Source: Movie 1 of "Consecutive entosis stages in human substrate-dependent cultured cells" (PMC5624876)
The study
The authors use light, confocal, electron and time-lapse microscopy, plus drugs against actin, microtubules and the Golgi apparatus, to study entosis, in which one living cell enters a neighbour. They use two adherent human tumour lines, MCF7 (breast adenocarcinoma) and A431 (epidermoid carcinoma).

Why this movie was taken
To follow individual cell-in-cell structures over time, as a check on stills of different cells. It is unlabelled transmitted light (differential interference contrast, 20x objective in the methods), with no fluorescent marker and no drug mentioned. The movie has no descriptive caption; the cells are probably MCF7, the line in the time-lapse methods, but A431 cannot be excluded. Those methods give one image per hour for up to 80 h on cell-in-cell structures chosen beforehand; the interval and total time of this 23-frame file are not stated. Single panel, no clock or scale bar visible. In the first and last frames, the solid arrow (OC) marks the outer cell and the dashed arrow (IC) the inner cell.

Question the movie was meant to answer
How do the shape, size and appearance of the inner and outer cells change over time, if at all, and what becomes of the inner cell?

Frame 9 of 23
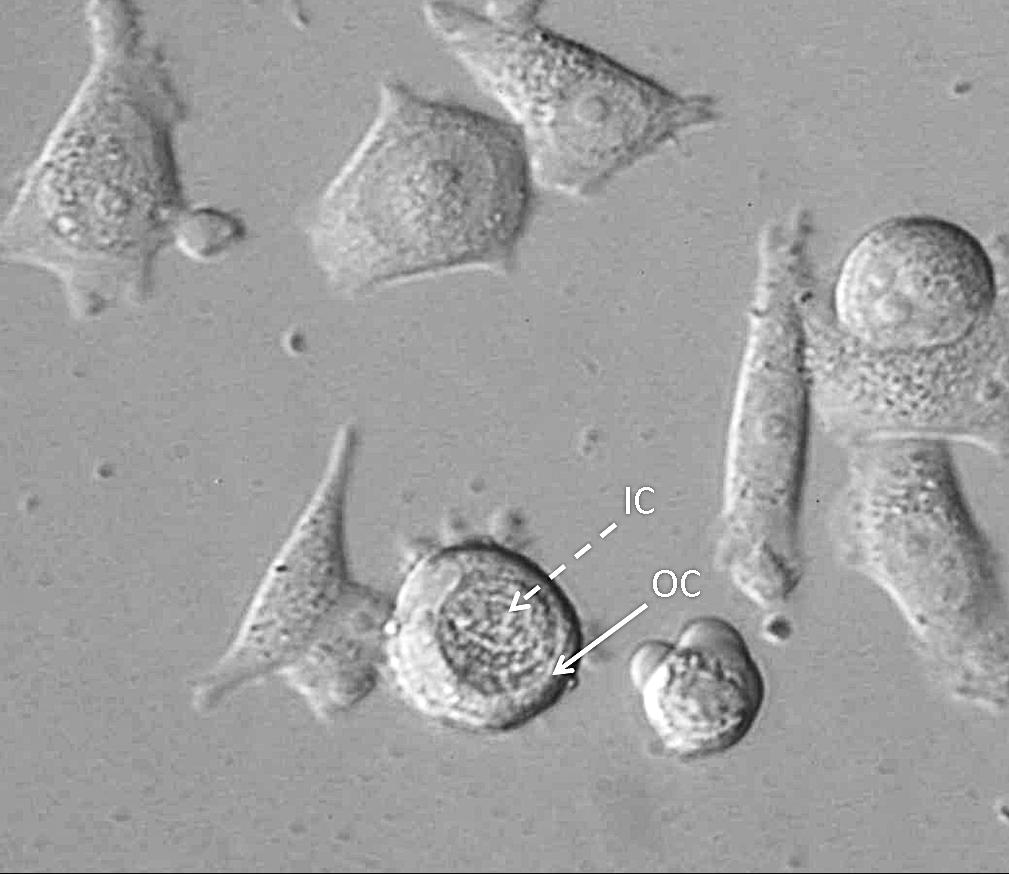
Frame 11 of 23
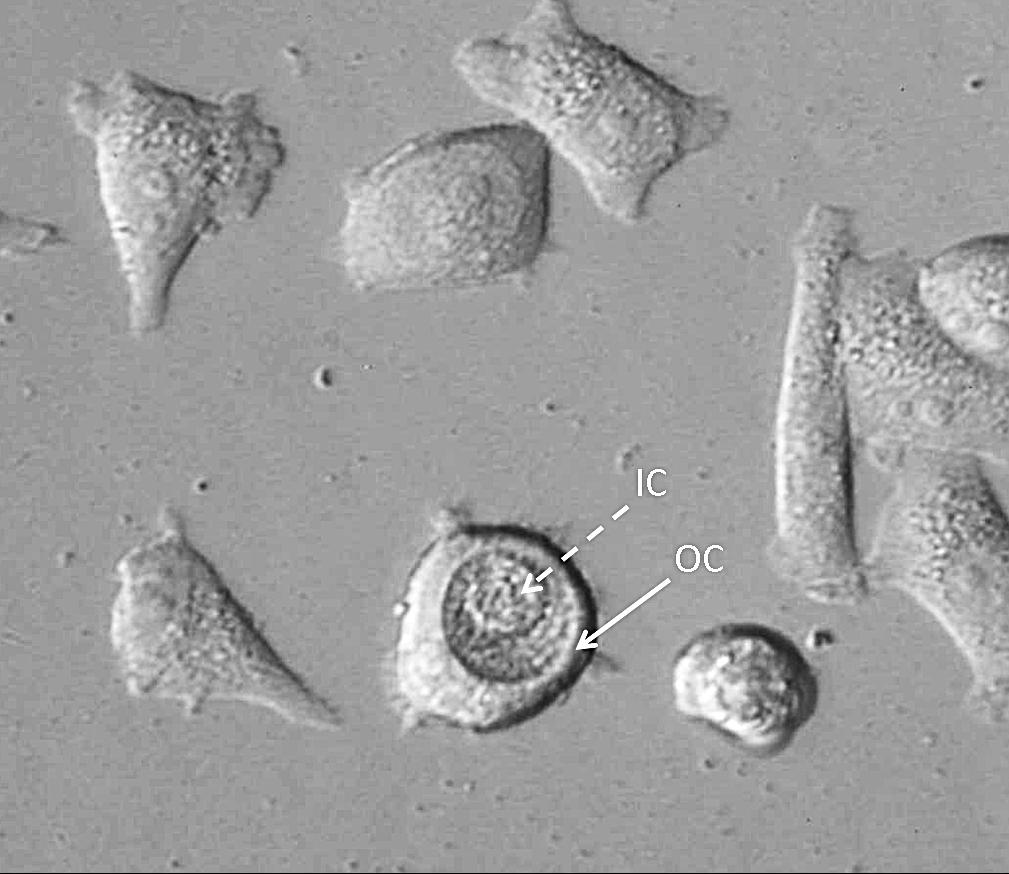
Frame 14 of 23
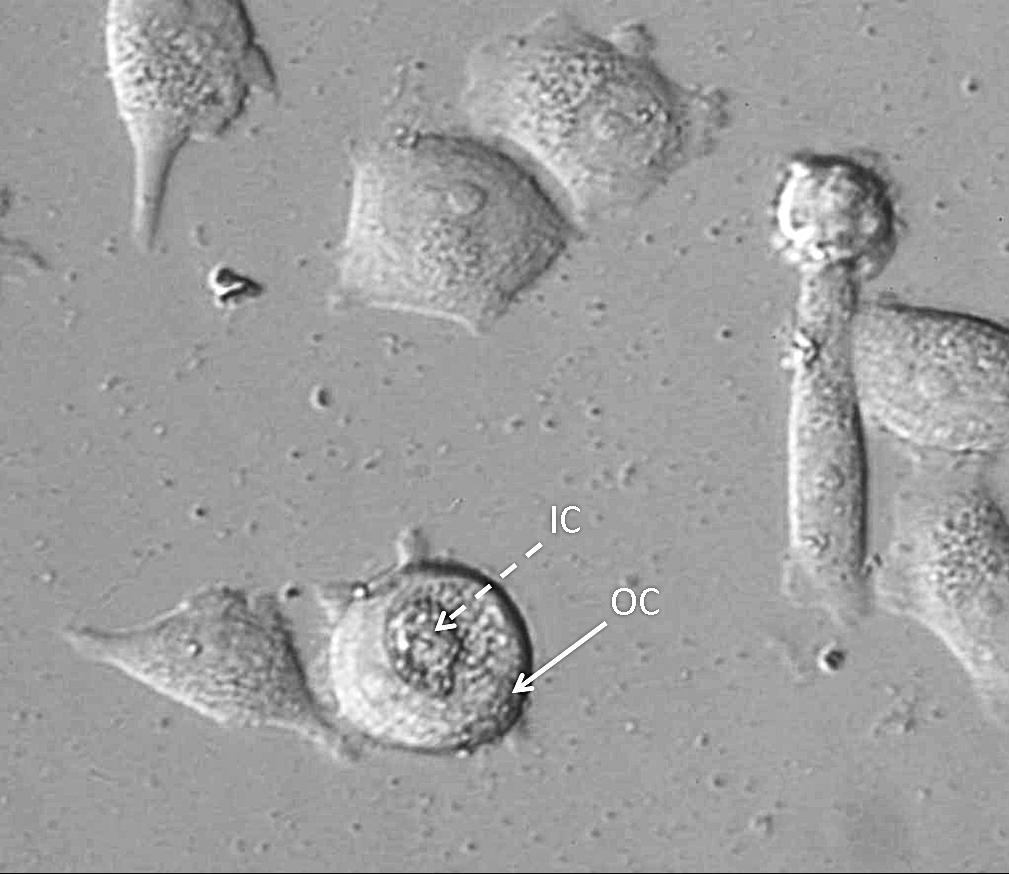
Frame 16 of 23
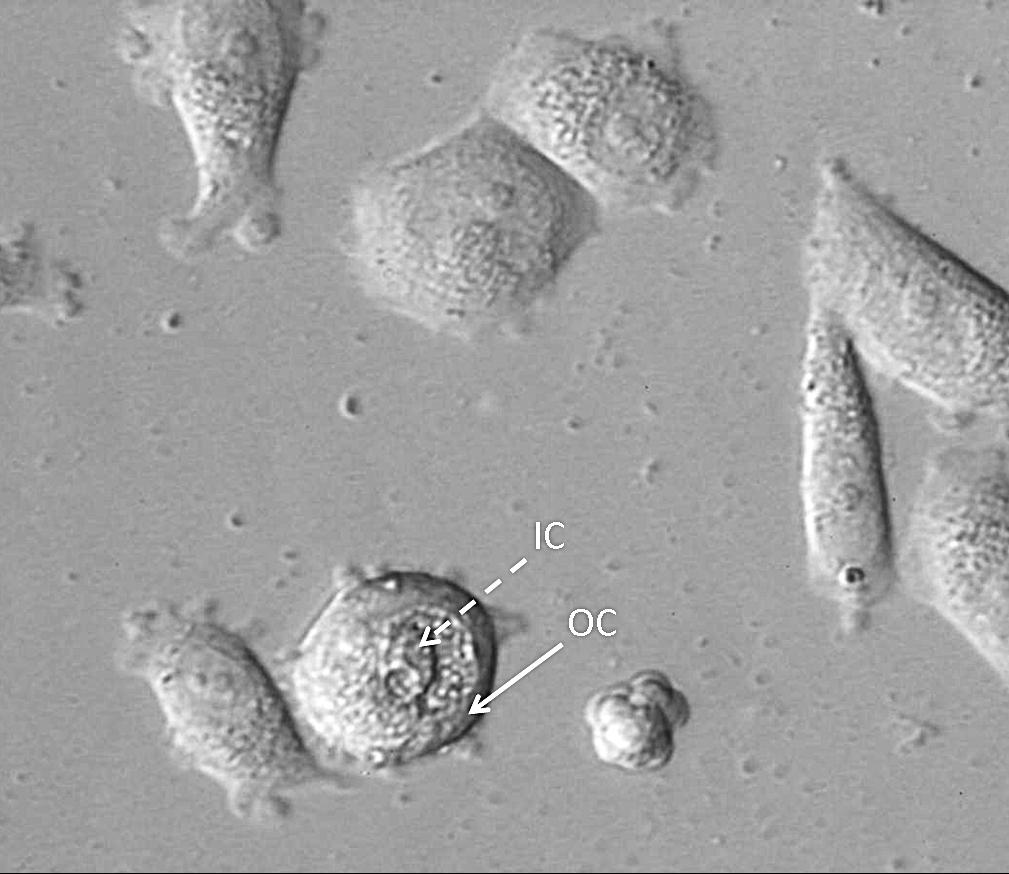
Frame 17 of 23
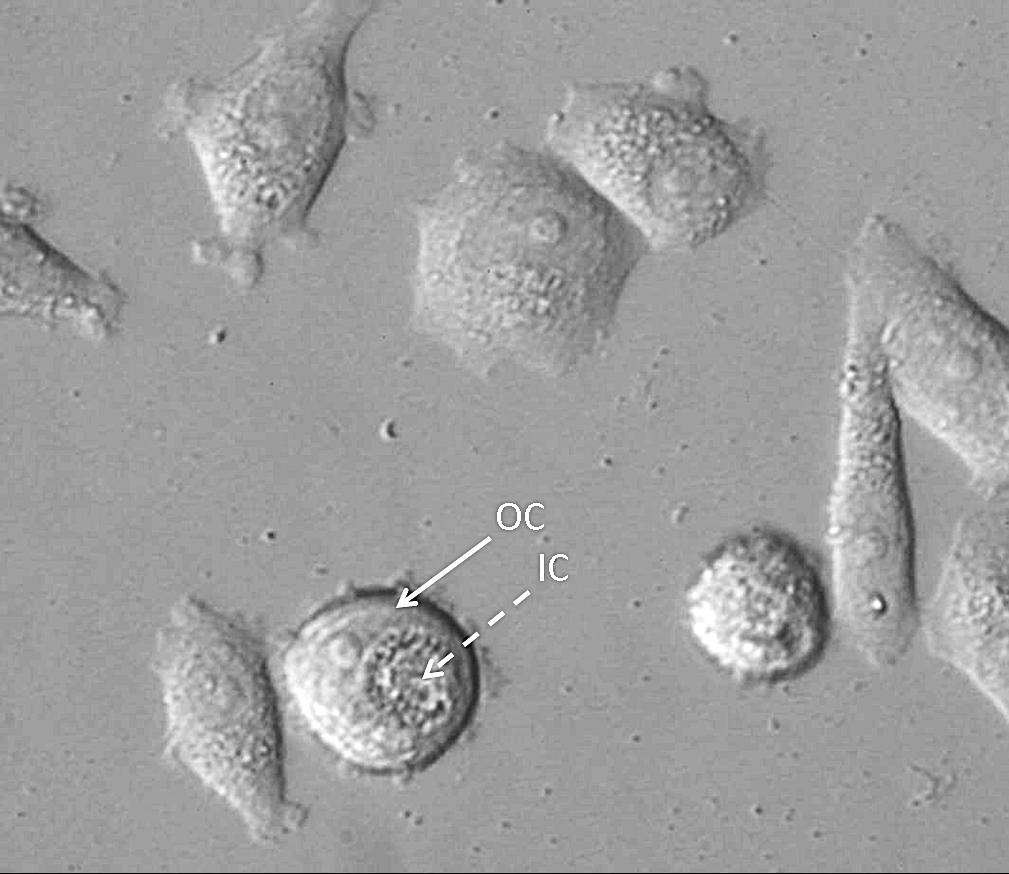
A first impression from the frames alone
Captive's optical shading looks reversed relative to the host while it is a sharp circle, then matches the host when it is a dense lump. Seen: in frames 10-13 the host is bright on its lower-left edge and dark on its upper-right edge, but the sharp inner circle is darkest on its lower-left side. In frame 23 the remnant is bright lower-left and dark upper-right, the same polarity as the host and nearby cells. Established: DIC shading follows the gradient of optical path, so opposite polarity means the enclosed body is optically thinner than what surrounds it. Inference: at peak size the circle may be a dilute, watery compartment (a swollen, leaky captive or a fluid-filled vacuole) that later lost its water and condensed. This would separate a permeabilisation and dilution phase from a compaction phase without any dye, and the earlier notes did not use it. Illumination changes before frame 21, so polarity must be judged against the host in each frame.

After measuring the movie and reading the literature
Captive's vacuole looks watery, then a dense lump
In the one cell filmed, the compartment in which a tumour cell digests a captive neighbour looked optically thinner than the host's own cytoplasm while it was large, and later ended as a small lump that looked denser than the host; water content itself was not measured.

What is missing comes first. This is one cell (1 of 1 testable; Movie 2 cannot test it). Refractive index, membrane integrity, pH and three-dimensional volume were not measured, outlines were by hand, and the intended positive control (vacuoles of a neighbour in frame 1) failed numerically. Water content, leakiness and cause are therefore untested.

In entosis a living tumour cell enters another and is usually digested there. The first reader saw the enclosed circle shaded opposite to its host, then like its host once it was a lump.

The reversal is real. In frames 9-12 the host is bright on its left and dark on its right, while the circle is darkest on its left. A simple inside-minus-outside contrast is reversed in 5 of 5 frames from 8 to 12, beyond the reversal that a bare dome produces; frames 7 and 14 are not. A fit of host dome plus enclosed sphere gives negative values in all 11 frames from 7 to 17, strongest in 10-12 (-0.58 to -0.70), and about zero in 18-19. Two captive-free cells gave positive values. The host's shading does not flip, so a microscope setting is not the cause.

The dense end is less firmly measured. By eye the lump matches the host in 3 of 3 frames, and an optical-path reconstruction peaks there. But the fit exceeds the captive-free range clearly only in frame 22; frames 20, 21 and 23 overlap it.

Radius rises from 53 pixels in frame 8 to 72 in frame 12, then falls to 27 in frame 23. Three results blur a simple swelling story: frame 7 was larger than frame 8, polarity does not follow size closely (frame 15), and the mass proxy scatters and is already lower in frame 13. Dilution by water is plausible but not shown.

Fig. 3 of the paper shows this same cell; its 14-hour panel is frame 12. There the circle is labelled entotic vacuole and only the granular core inner cell. A dilute vacuole around a disintegrating captive is therefore the best reading, 75%; a swollen, leaky captive remains possible.

The paper reports vacuole shrinkage, vacuolization and remnants and shows phase-bright vacuole space in other cells. Acidification of the vacuole is known, and its shrinkage is cited. What is left as new is an optically thin, enlarged state before shrinkage, in one cell. The searches found no refractive-index study of entosis, which is weak evidence of absence.

Verdict: a confirmed optical change, largely expected of a digestive vacuole; the brief enlargement is a lead, not a finding.

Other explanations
1. Swollen, leaky captive filling the vacuole (first reader's first option), about 20%. For: one smooth edge, granules throughout. Against: authors label a separate core, visible in f11-f12. No membrane dye, so untested.
2. Host dome shading mimicking reversal: explains f7 and f14 on the ring measure; does not explain f8-f12. Under 5% for the main claim.
3. Focus, bias or illumination change: the host does not flip in the same frames. Under 3% for f8-f17. It can distort the late values, since illumination and sharpness change at f20-f21.
4. Geometry: host thinner over the vacuole, rather than lower index, about 10%; not separable in one focal plane.
5. The late positive values are partly method bias: captive-free cells give up to about +1.1 at the 95% end; this could account for the f20 and f21 numbers, not f22.

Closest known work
Nearest opened: PMC5624876 (source, opened): same cell, labels the vacuole and remnants and states vacuole shrinkage. Left as new: the optically thin state at peak size and the enlargement just before shrinkage, in one cell.
PMC7822940 (opened, passages): vacuole pH falls through acidification, death and degradation; cites Krishna 2016 for PIKfyve/TRPML1-dependent vacuole shrinkage and nutrient recovery. No refractive index in the passages read. Krishna 2016 was searched for but not found or opened.
PMC10907354 (opened, passages): review of the five stages; no optical density result in the passages read.
PMC10787830 (opened, passages): internalised cell seems denser than the outer cell by correlative EM, the opposite of the thin phase here, though possibly at another stage.
PMC11174527 (opened, passages): holographic tomography of cell-death types; entosis not in the passages returned.

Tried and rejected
Plain ring contrast: biased negative by host dome shape, replaced by a two-body fit with 2 captive-free cells as null. First fixed-geometry fit: same sign f7-f12 in weaker form, values near zero in f14. Vacuoles of the large vacuolated cell in f1 as a positive control: reversed by eye, but the fit gave an oblique direction and R2 0.30, partly under labels, so this control failed and is not relied on. Mass proxy: too scattered to show conservation. A check returned nothing and was repeated as a check. Not run: blind or automatic outlining; any numerical polarity test on Movie 2.

